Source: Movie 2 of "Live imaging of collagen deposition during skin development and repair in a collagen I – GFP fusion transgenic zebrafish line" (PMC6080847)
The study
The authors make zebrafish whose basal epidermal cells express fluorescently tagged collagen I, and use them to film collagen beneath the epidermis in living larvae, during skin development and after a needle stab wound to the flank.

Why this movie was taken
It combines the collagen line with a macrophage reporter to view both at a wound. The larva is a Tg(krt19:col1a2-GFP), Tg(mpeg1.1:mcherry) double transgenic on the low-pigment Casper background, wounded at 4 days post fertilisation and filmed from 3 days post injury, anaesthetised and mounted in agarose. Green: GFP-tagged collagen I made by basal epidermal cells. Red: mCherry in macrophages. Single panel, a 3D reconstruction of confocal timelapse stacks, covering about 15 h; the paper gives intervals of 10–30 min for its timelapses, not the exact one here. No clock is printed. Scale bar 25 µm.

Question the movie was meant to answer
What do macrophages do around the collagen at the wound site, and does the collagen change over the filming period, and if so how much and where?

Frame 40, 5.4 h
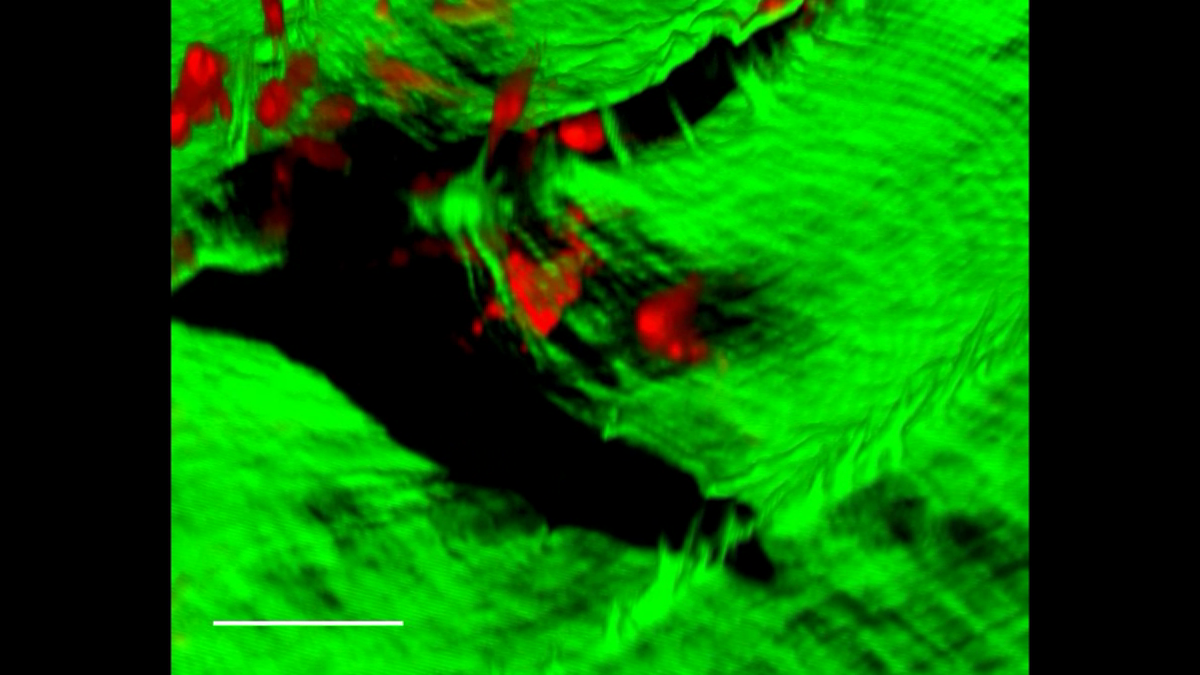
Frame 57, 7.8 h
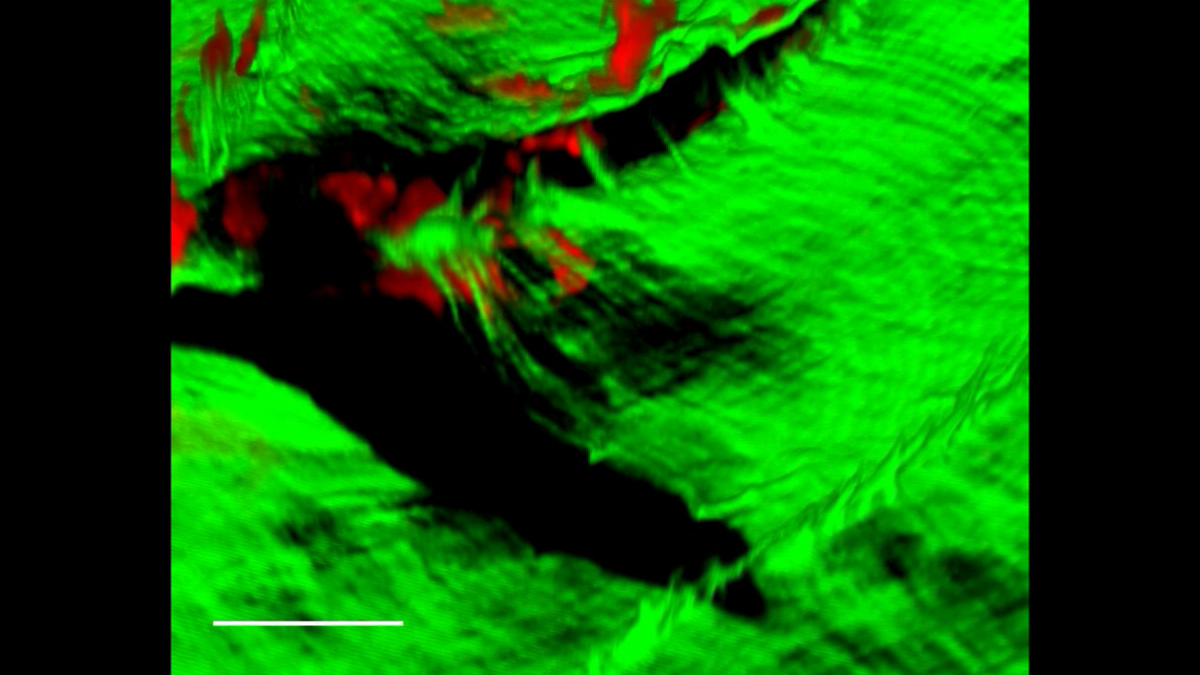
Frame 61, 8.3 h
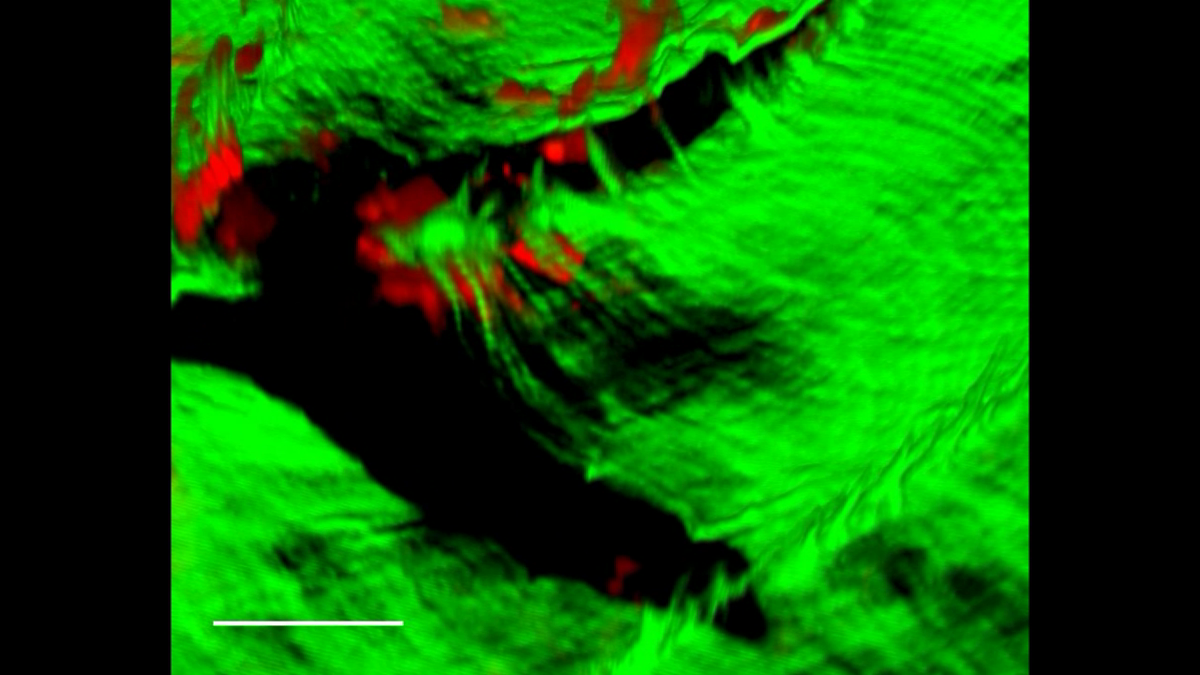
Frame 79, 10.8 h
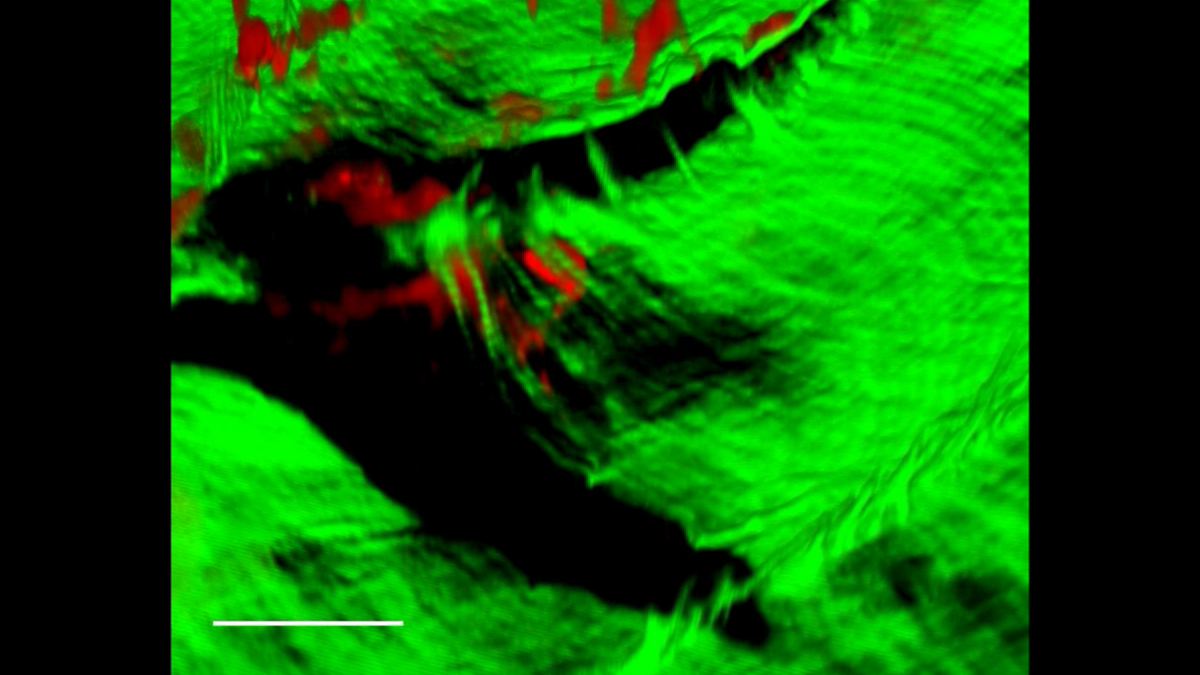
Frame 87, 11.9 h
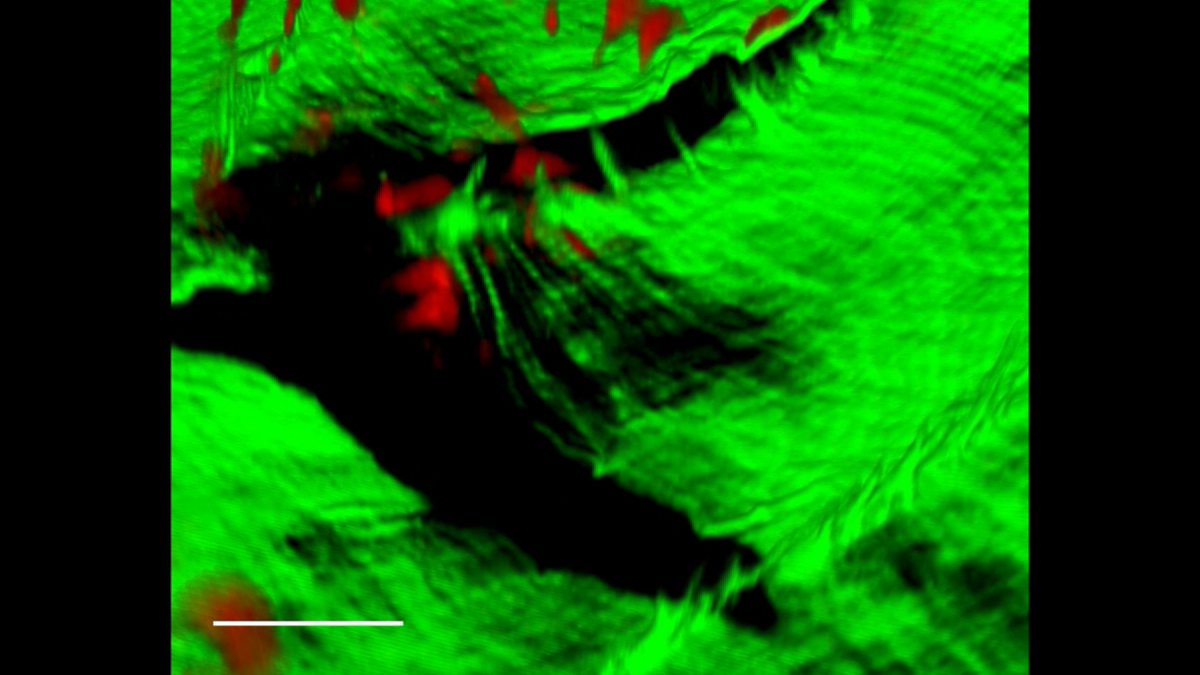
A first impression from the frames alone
Macrophages reuse one corridor across the collagen-free gap. Seen: macrophage processes or beads lie on nearly the same line from the knot toward the opposite tongue at about 6.0-7.2 h, 9.3-10.8 h, 12.8 h and 13.2 h, with retraction in between (7.8-8.3 h and 11.9 h). Fainter pieces lie near it at 4.2-5.4 h. The line follows the drifting matrix and most of the gap stays unvisited. Inference: freely searching cells should scatter in direction, so reuse suggests a fixed unlabelled track. Candidates are an untagged or GFP-poor fibre, a regrowing sensory axon, a border between resealed epidermal cells, or a trail left by the first process. It would mean the gap holds an organised substrate that guides macrophages before tagged collagen appears. Several uses may come from one cell, which could repeat its direction by its own polarity.

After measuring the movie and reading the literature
A wound macrophage reaches twice along one line
In one healing fish wound, what looks like a single macrophage reached across the collagen gap, pulled back, and reached again along almost the same line, but two later arms took other routes, so a hidden track is possible and untested.

Untested first: no marker shows any track, depth is lost in the 3D rendering, and no second fish with labelled macrophages exists. What follows concerns one gap, probably one cell, and two events.

The wound is a hole in the tagged collagen, with a dense collagen knot on one side and a collagen tongue about 28 um away. The reader proposed that macrophages repeatedly cross it along one corridor. Two of four claimed uses hold.

The file has 25 distinct images. Registered on knot and tongue, an arm from the lower side of the knot lies on nearly one line in two bouts, about 5.9-7.2 h and 8.9-11.3 h, measured in seven images. The bouts differ by 0.5-1.2 um, but by 2.0-5.2 um in raw coordinates, so the line moves with the tissue. Within a bout the scatter is smaller, 0.3-0.65 um, so the second bout is slightly shifted. The arm thins to beads at f57 and is undetectable over most of the gap in one image, f61; a dim thread could have survived.

The two later uses fail. At 12.8 h the fragments are detached and 6-7.5 um away, across the axis. At 13.2 h a bowed chain runs 4-5 um off, from a body that has moved down. The body remains at the knot in six images after f83 without using the line.

The plainest explanation is geometry: a macrophage anchored at the knot extends again from the same root in the same direction. A body is present there in 10 of 10 images during f44-83. I first thought the tongue macrophage was the target, but bright red there is nearly absent in two of the seven arm images, so it cannot be the sole cue.

A physical guide remains possible. The paper shows fibroblast-like cells in much of the collagen-free gap at 2 dpi (Fig S3C) and describes horizontal tethers in healing wounds (Fig 3K,L). A gap without tagged collagen is therefore not empty. An epidermal border fits less well, because that layer is a mosaic of small polygons. No green lies on the line, but the display clips faint signal.

The paper does not describe macrophage paths. The nearest opened work shows path memory in cultured epithelial cells. What is left as new is a two-event anecdote in a living wound. The deciding test is faster imaging in original 3D stacks with fibroblast and membrane markers, asking whether different macrophages use the same line.

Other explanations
1. Unlabelled physical route: border of fibroblast-like cells, torn myoseptum, horizontal tether or untagged fibre (about 28%). FOR: Fig S3C shows fibroblast-like cells in much of the collagen-free gap at 2 dpi; text and Fig 3K,L describe horizontal tethers between myosepta; Fig S3A shows straight myosepta; Fig S6A shows faint fibres in a 4 dpi gap; the line moves with the matrix. AGAINST: green on the line is 0.03-0.05/255, no more than beside it, though black clipping makes this weak; f91 and f96 do not use it; no arm on it in 6 of 6 images after f83.
2. Footprint of the first arm (about 10%). FOR: known for cultured cells. AGAINST: ignored by later arms; no matrix marker.
3. Incomplete withdrawal, a thread below display threshold kept throughout, so only one event (about 10%). FOR: beads at f57 and only one clear image. AGAINST: red near 0 at f61 over most of the gap; clipping could hide a thread.
4. Epidermal cell border or sensory axon (about 5%). The 4 dpi epidermis is a mosaic of polygons roughly 10-15 um wide, which fits a nearly straight 15-20 um line poorly; axons are unlabelled.
5. Projection coincidence: bouts at different depths (about 2%); cannot be measured.

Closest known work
Nearest: PMC8257581 (opened, passages): cultured MDCK cells leave fibronectin/laminin footprints and re-enter visited ground. Same: return to a used path. Differs: epithelial cells in vitro, whole-cell movement, footprint demonstrated. Left as new: only the in vivo anecdote of one macrophage arm re-using a line twice in a wound gap.
PMC12889812 (opened, passages, a check, preprint): zebrafish neutrophils extend protrusions down paths set by epithelial cells. Same: leukocyte arms channelled by surrounding cells; differs: neutrophils in epithelium, no repeated use shown in passages read.
PMC7511357 (opened, passages): protrusions bridge matrix gaps in vitro; differs: no repeated line.
PMC7479939 (opened, passages): macrophages drag pigment-cell airinemes in zebrafish skin; differs: other cells' filaments, meandering.
PMC9038224 (abstract only): review saying neutrophils do not follow predetermined tissue paths.
PMC8115330 (opened, no passage matched; abstract): zebrafish macrophage shapes during migration; no reuse in abstract.
Ten searches returned no report of macrophages reusing one line in a larval skin wound.

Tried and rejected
All four claimed uses as repeats: rejected, f91 and f96 are 4-7.5 um off. First raw-coordinate comparison in a check: rejected because its window took in the upper macrophage; redone by mapping the same centrelines back. Tongue macrophage as necessary target: weakened, nearly absent in 2 of 7 arm images. Green along the line: none above neighbours, but clipped. Random-direction p value: not computed, because successive images of one cell are not independent and there are only two bouts. 110 frames as samples: rejected, 25 are distinct. Bleed from green was limited by requiring red above green. The red measure reads zero in the corridor at f1 and high values in visible arms.

